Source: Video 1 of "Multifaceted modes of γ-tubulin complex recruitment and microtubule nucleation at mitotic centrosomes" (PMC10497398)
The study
The authors use Drosophila genetics and imaging of third-instar larval brain cells to ask how γ-tubulin complexes are recruited to centrosomes in mitosis, and how centrosomes nucleate microtubules.

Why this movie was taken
It is the control for a live temperature-shift experiment, to be compared with mutant cells. It shows a living mitotic brain cell in a wild-type background, expressing Jupiter-mCherry (greyscale), which marks microtubules. The cells also carry GFP-PACT to locate centrosomes, but that channel is not displayed. The brain was semi-squashed against a temperature-control chip. Cooling from 20°C to 5°C begins at −174 s and rewarming to 20°C begins at 0 s. Single panel; the printed clock runs from −210 s to 168 s, relative to the start of warming. Z-stacks (500 nm steps) were taken every 6 s, and the methods say stacks were shown as maximum-intensity projections. Temperature changes move the glass, so focus was adjusted by hand. No scale bar is given.

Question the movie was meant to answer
How does the microtubule signal behave, at the centrosomes and elsewhere in the cell, before, during and after the temperature changes?

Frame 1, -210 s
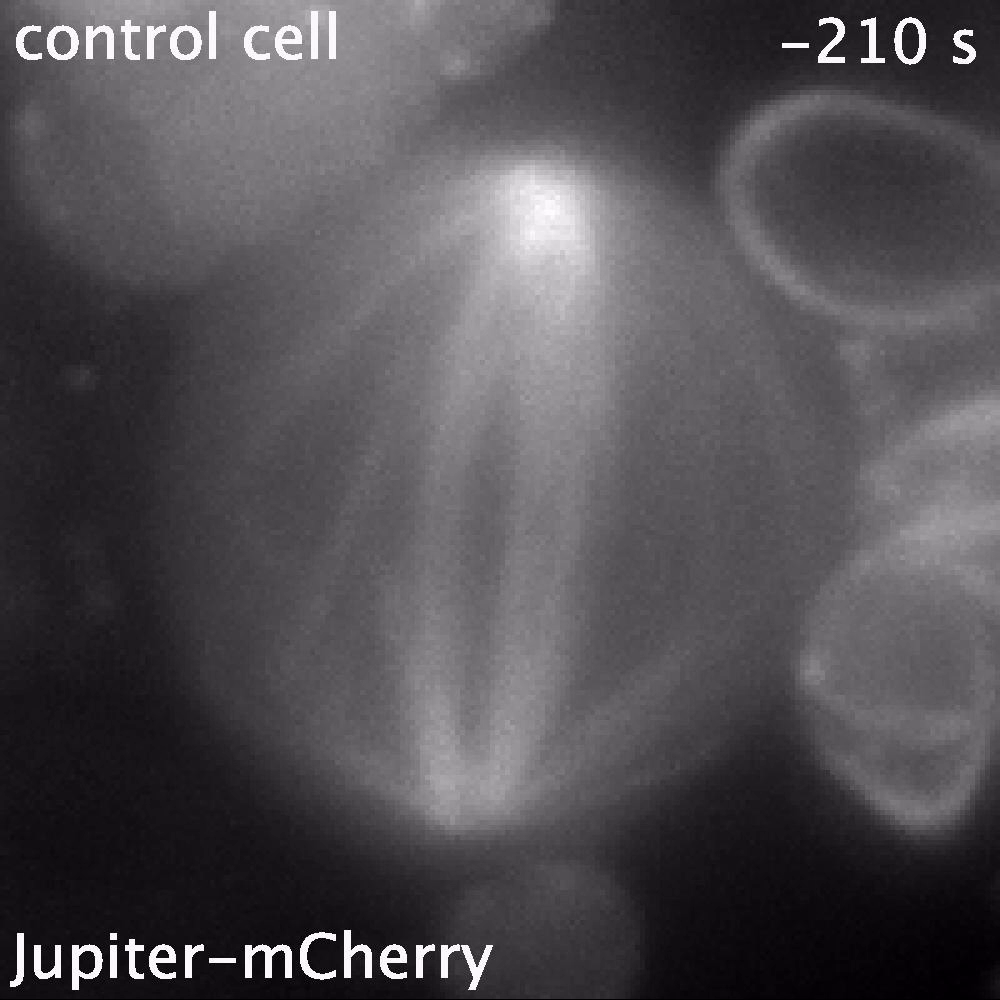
This large, rounded brain cell, probably a neuroblast from its size, is in mitosis at 20°C, 36 s before cooling, and holds an assembled bipolar spindle. Jupiter-mCherry binds along microtubules, so its signal reports mainly polymer over a dimmer cytoplasmic pool. Thick bundles run pole to pole around a darker core, and fainter astral fibres sweep from both poles toward the cortex. One pole is much brighter; neuroblast centrosomes are often unequal, but a difference in depth or focus could contribute. The chromosomes are unlabelled, so the stage, plausibly metaphase, is an inference. Smaller neighbours look like interphase cells, with microtubules in a cytoplasmic rim around a dark nucleus.

In mitosis, centrosomes expand their pericentriolar material and recruit γ-tubulin ring complexes, which template new microtubules. Microtubules also arise around chromatin and from the sides of existing ones. The polymer turns over constantly, so this steady-looking spindle is a balance of growth and loss.

Cold shifts that balance toward depolymerisation, while centrosomes can keep their nucleating material. Cooling should therefore strip away existing polymer, and rewarming should reveal where new microtubules form and how quickly. This control sets the normal response against which cells with impaired γ-tubulin recruitment can be judged.

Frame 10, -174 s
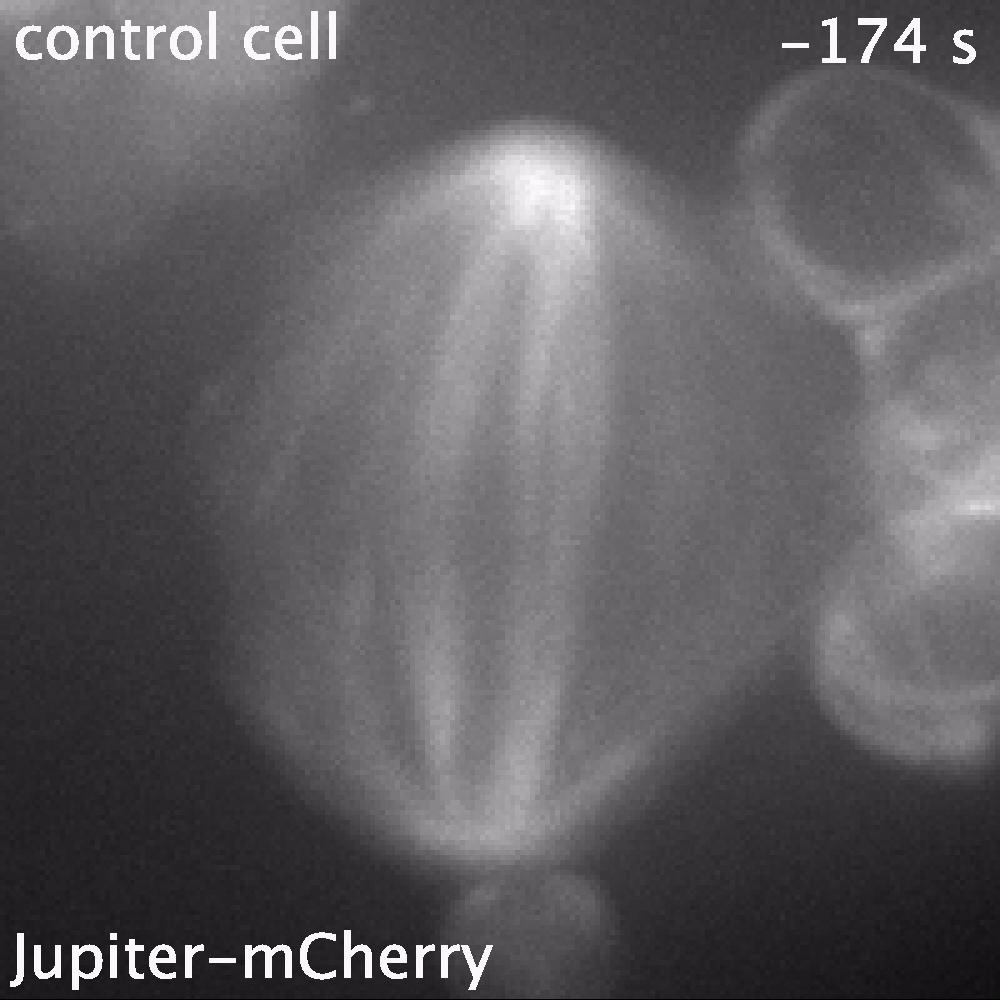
The spindle holds its steady state through the last 36 s at 20°C, so this is the baseline as cooling starts: the polymer lost at any moment is being replaced. Thick Jupiter-mCherry bundles still span from pole to pole, and astral fibres still curve from both poles along the cell's flanks. There is no sign of spindle breakdown or of an anaphase-like reorganisation, which fits a cell waiting in metaphase, although the chromosomes remain unseen.

Individual fibres sharpen and fade, and the cell outline and pole spacing shift slightly. The neighbouring cells change appearance too, so a moving focal plane explains this better than spindle growth or remodelling.

The stronger pole stays stronger despite these focus shifts, which makes a real difference in microtubule density around the two centrosomes somewhat more likely, though a tilted spindle remains possible. A cold response cannot be judged yet, because the temperature drop is only now beginning.

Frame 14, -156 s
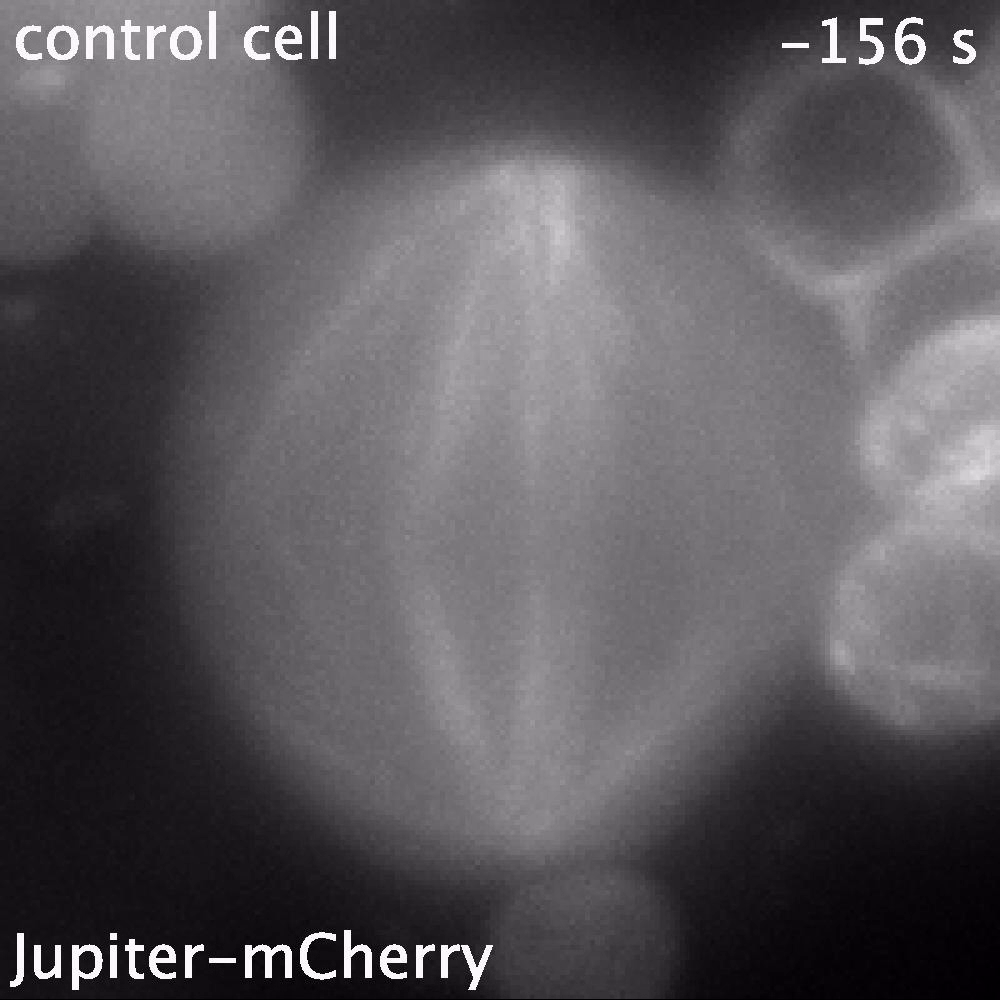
The spindle is beginning to lose microtubules within 18 s of the start of cooling, with loss now outpacing replacement. The pole-to-pole bundles become thinner and fainter, and the dense cap at the stronger pole dims progressively, while the cytoplasm between fibres becomes brighter and more even. That pairing suggests Jupiter-mCherry is being released from shrinking polymer into the soluble pool. Shifting focus surely contributes, but the neighbouring interphase cells show clear rims at the end of this interval, when the spindle has lost contrast, so blur alone is a poor explanation.

The loss is partial. Fibres still converge on both poles, which remain about as far apart as before, and some astral fibres persist along the flanks. In other cells, kinetochore-attached bundles resist cold longer than dynamic astral and interpolar microtubules; the surviving inner bundles may be of this kind, but kinetochores are unlabelled.

Both poles dim by a similar fraction, roughly 40%, so the stronger one keeps its lead. The cold therefore seems to act on both asters alike, without evening out the difference between them.

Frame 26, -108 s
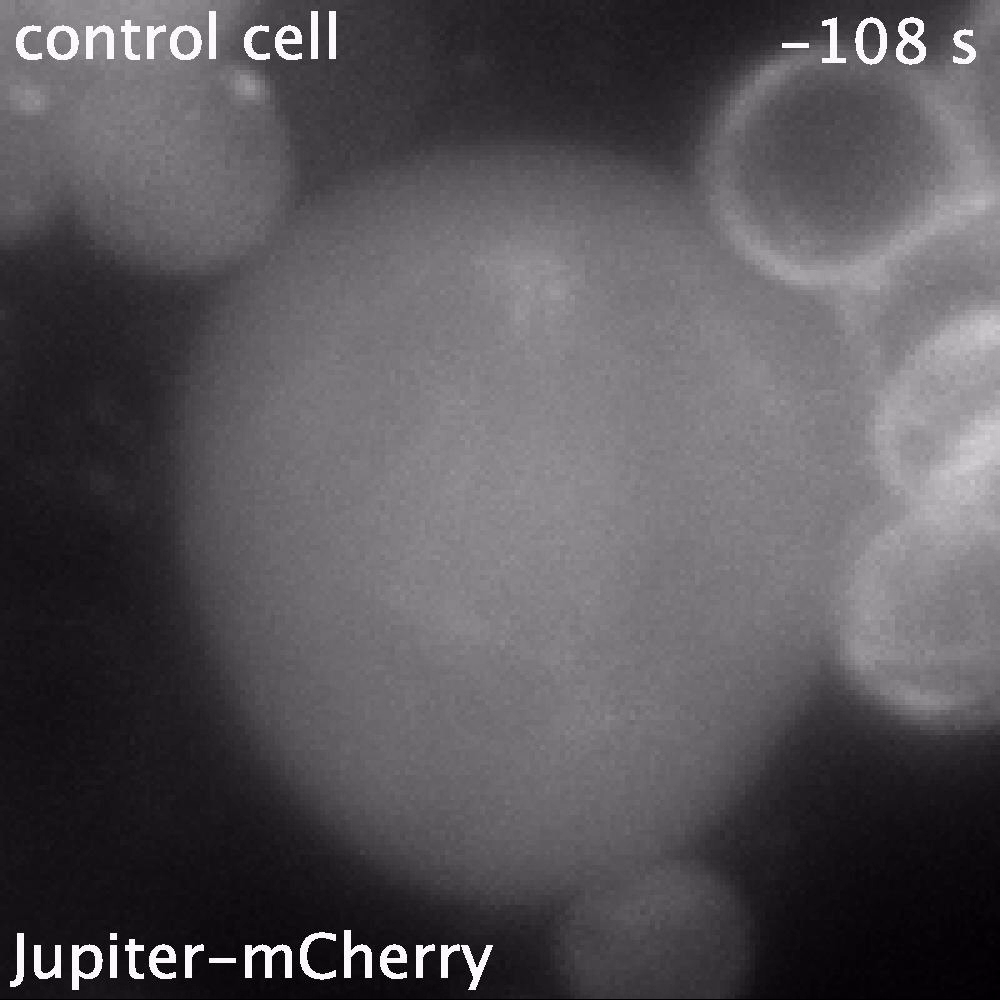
The spindle has almost completely depolymerised about a minute into cooling. The astral fibres and pole-to-pole bundles fade most steeply between about −156 and −132 s, leaving faint traces of the inner bundles and then a cytoplasm that is nearly even, as expected if Jupiter-mCherry disperses when its polymer disappears. Neighbouring interphase cells keep bright rims, so focus alone cannot explain the loss; their microtubules are probably more cold-stable.

A weak patch survives at the stronger pole, while the other keeps at most a trace. The patch could be short cold-resistant microtubules, or Jupiter or its bound tubulin retained at the centrosome.

The spindle also shortens as it fades. The patch at the stronger pole moves away from its cortex, and the faint point where fibres converge at the weaker pole drifts inward too, so by −126 s the poles appear about a sixth closer together than at −156 s. The cell's pointed ends round off over the same time. Probably the microtubules that held the poles apart and pressed or tethered them to the cortex are being lost, letting the centrosomes move inward, though refocusing may contribute.

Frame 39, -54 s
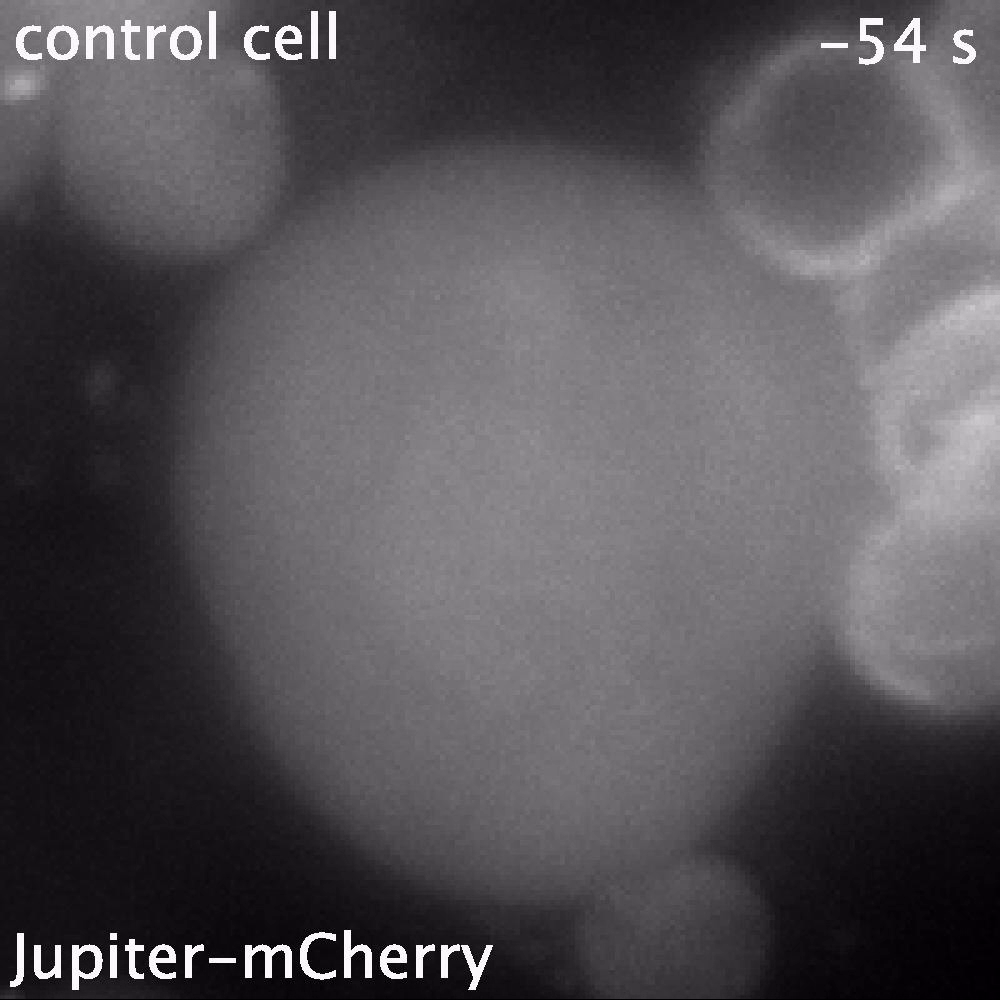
The mitotic cell is settling into its cold state, with almost no detectable microtubule array left and its tubulin presumably mostly soluble. The remaining patch at the stronger pole fades mainly between about −102 and −78 s, then lingers as a faint haze. This slower tail after the steep spindle loss suggests that at least part of the patch was short microtubules near the centrosome, which outlasted the rest. The haze could be a few remaining stubs or centrosome-bound protein. A very faint streak along one flank comes and goes, so it may be a residual bundle drifting through focus.

The dispersed Jupiter-mCherry is not perfectly even. The former spindle region stays a few per cent brighter than its surroundings, with a fairly sharp edge and a slightly darker margin, so the spindle seems to leave a compartment behind. In neuroblasts, endoplasmic reticulum forms an envelope around the spindle [PMC4554919], and in fly embryos without microtubules free tubulin still gathers in this region [PMC4114980]; either could explain it, but neither is labelled here.

Neighbouring interphase cells keep their rims, again arguing against focus or bleaching alone. The mitotic cell stays rounded, probably supported by its actin cortex, and no dark nucleus re-forms, so nothing suggests mitotic exit. The centrosomes probably still hold γ-tubulin complexes, but polymer cannot be sustained at this temperature.

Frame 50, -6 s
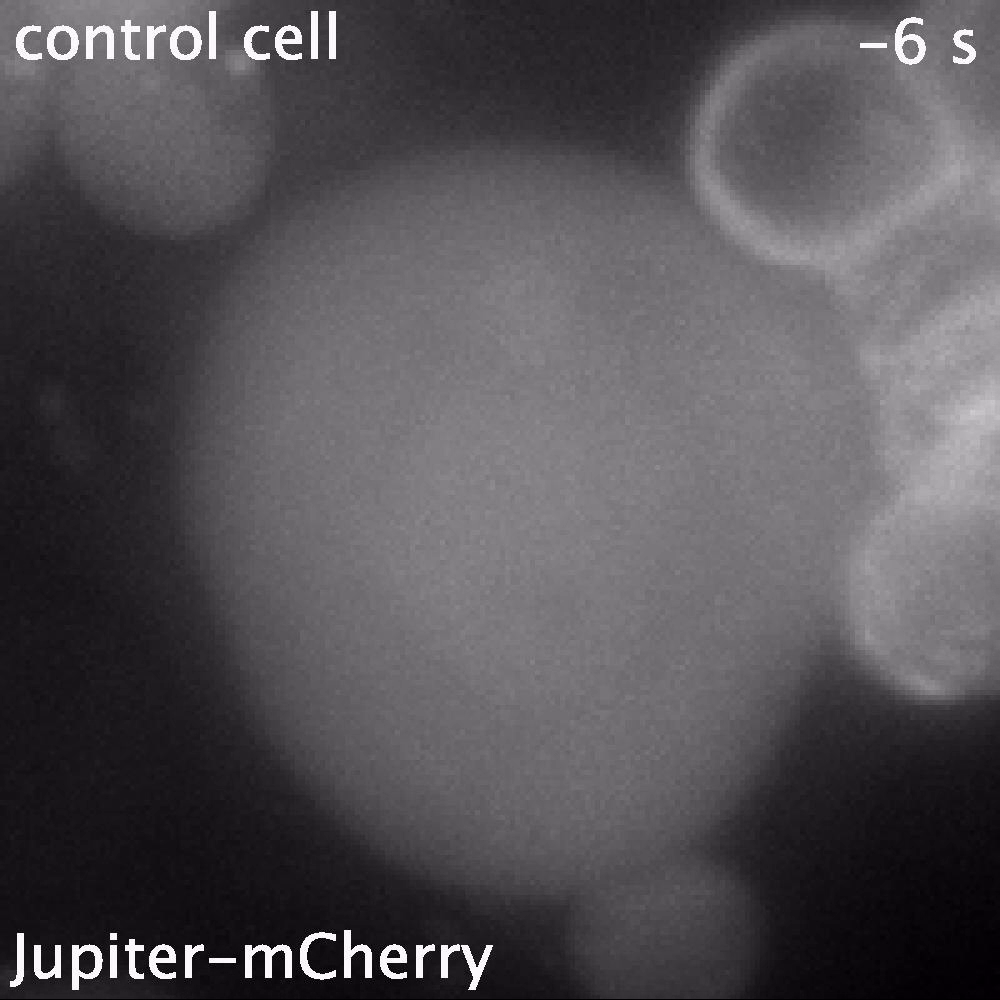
The mitotic cell has reached a cold plateau and hardly changes over these 48 s. Jupiter-mCherry stays almost even through the cytoplasm, apart from the faintly brighter domain where the spindle was, with no bundles, asters or regrowth. After almost three minutes of cooling, any nucleation that the centrosomes still start evidently cannot build lasting, detectable polymer.

A very faint haze persists in the region of the former stronger pole without clearly shrinking further. Such a stable remnant fits protein retained at the centrosome or a few cold-resistant stubs better than microtubules still steadily depolymerising, but it is barely above background.

Neighbouring interphase cells keep their bright rims; the shifting detail within them is probably refocusing. With warming due in 6 s, the mitotic cell offers a nearly clean starting point: a large, presumably assembly-competent tubulin pool and almost no old spindle. New arrays should therefore reveal where nucleation is strongest, although undetected stubs could still act as seeds.

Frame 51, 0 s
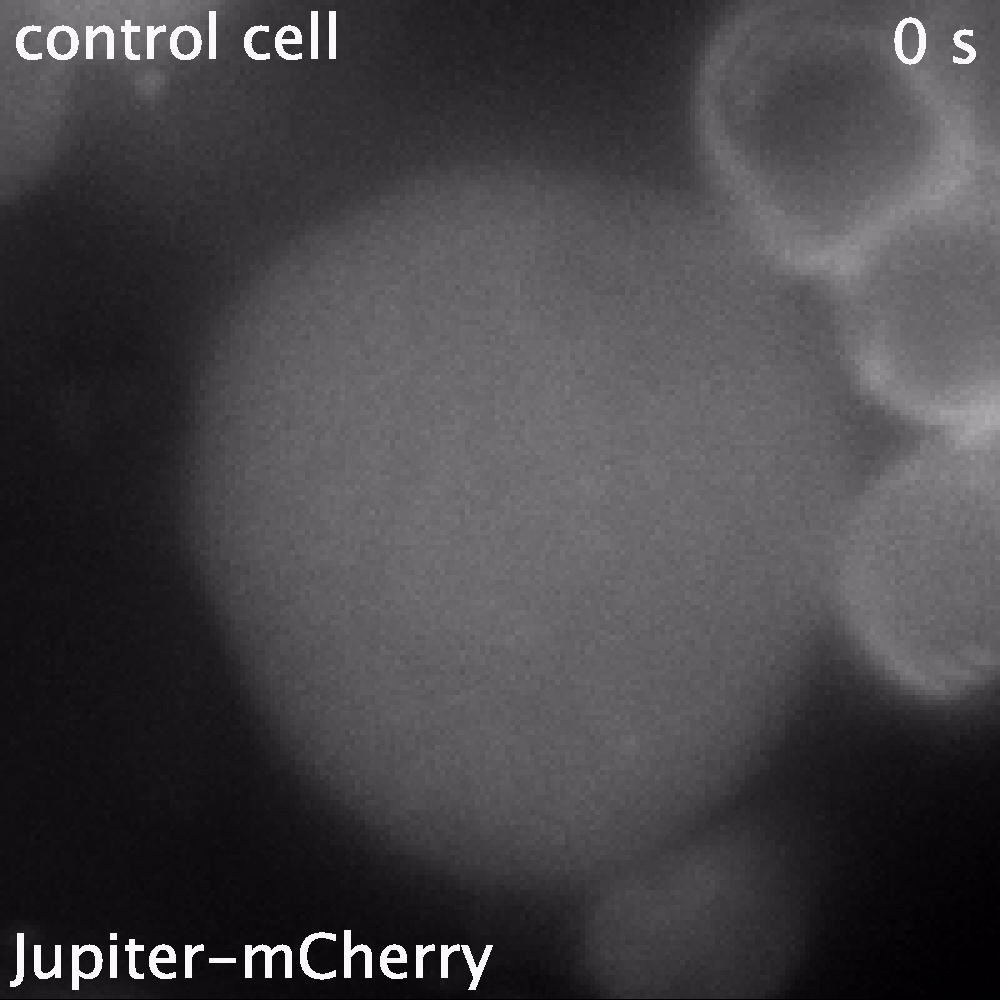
The mitotic cell is still in its cold, depolymerised state at the moment warming begins, and it shows no regrowth yet. Jupiter-mCherry remains nearly even through the cytoplasm, with no aster at either former pole and no fibres elsewhere. That is expected, because the sample has had no time to warm.

The changes around it come mainly from a jump in focus as the temperature control switches. Neighbouring interphase cells suddenly present different cross-sections, with rims and dark interiors in new places, and the mitotic cell's outline shrinks slightly and dims, too fast for a coordinated biological change. The faint haze at the former stronger pole can no longer be made out, but this cannot be read as final loss of a remnant, since that centrosome may simply have left the sharpest planes.

This frame is therefore the zero point: microtubules that appear from here on will be almost entirely new polymer, though early asters could be missed until focus recovers.

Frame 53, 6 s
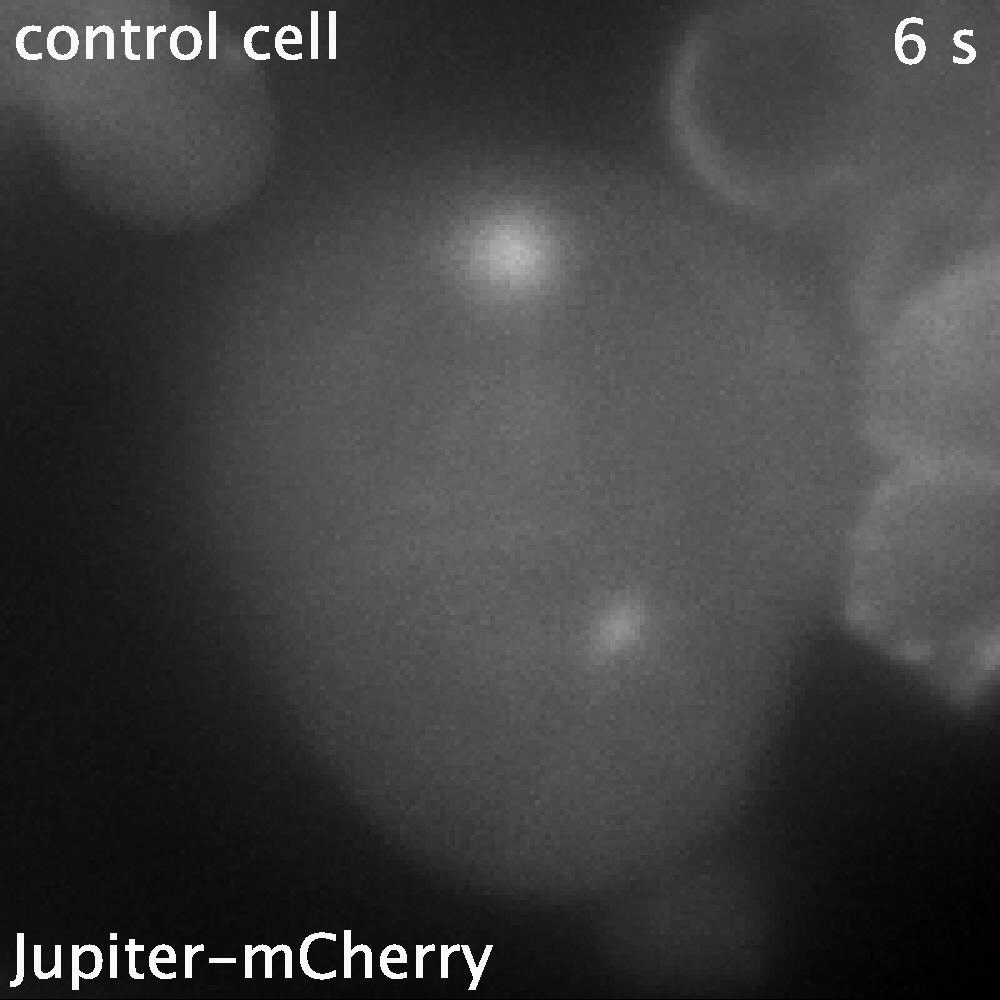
The two centrosomes have begun building microtubules within about 6 s of the switch to warming. Jupiter-mCherry now concentrates in two compact foci where the cytoplasm was almost even at 0 s. Focus also shifted, as the neighbours' new cross-sections show, but these foci far outshine the faint haze of the cold plateau, so refocusing alone is an unlikely explanation.

Such speed suggests that nucleating complexes stayed on the centrosomes through the cold, probably including γ-tubulin rings, and needed only warmth for soluble tubulin to polymerise. Regrowth from undetected stubs could contribute. Individual microtubules are not resolved, so each focus is best read as a dense cluster of short ones. One focus is larger and brighter, consistent with unequal centrosome activity, although depth may exaggerate the difference.

The stronger centrosome lies near its cortex, but the weaker one now sits deep in the cell, and the two appear only about two-thirds as far apart as the poles before cooling. They probably moved inward once the spindle was gone, though tilt could shorten the apparent distance.

A faint patch and thin streaks also lie between the foci, absent at 0 s and far weaker than the asters. Centrosomes therefore dominate the first polymer, but some assembly may already be under way in the spindle region, so this interval cannot show which started first.

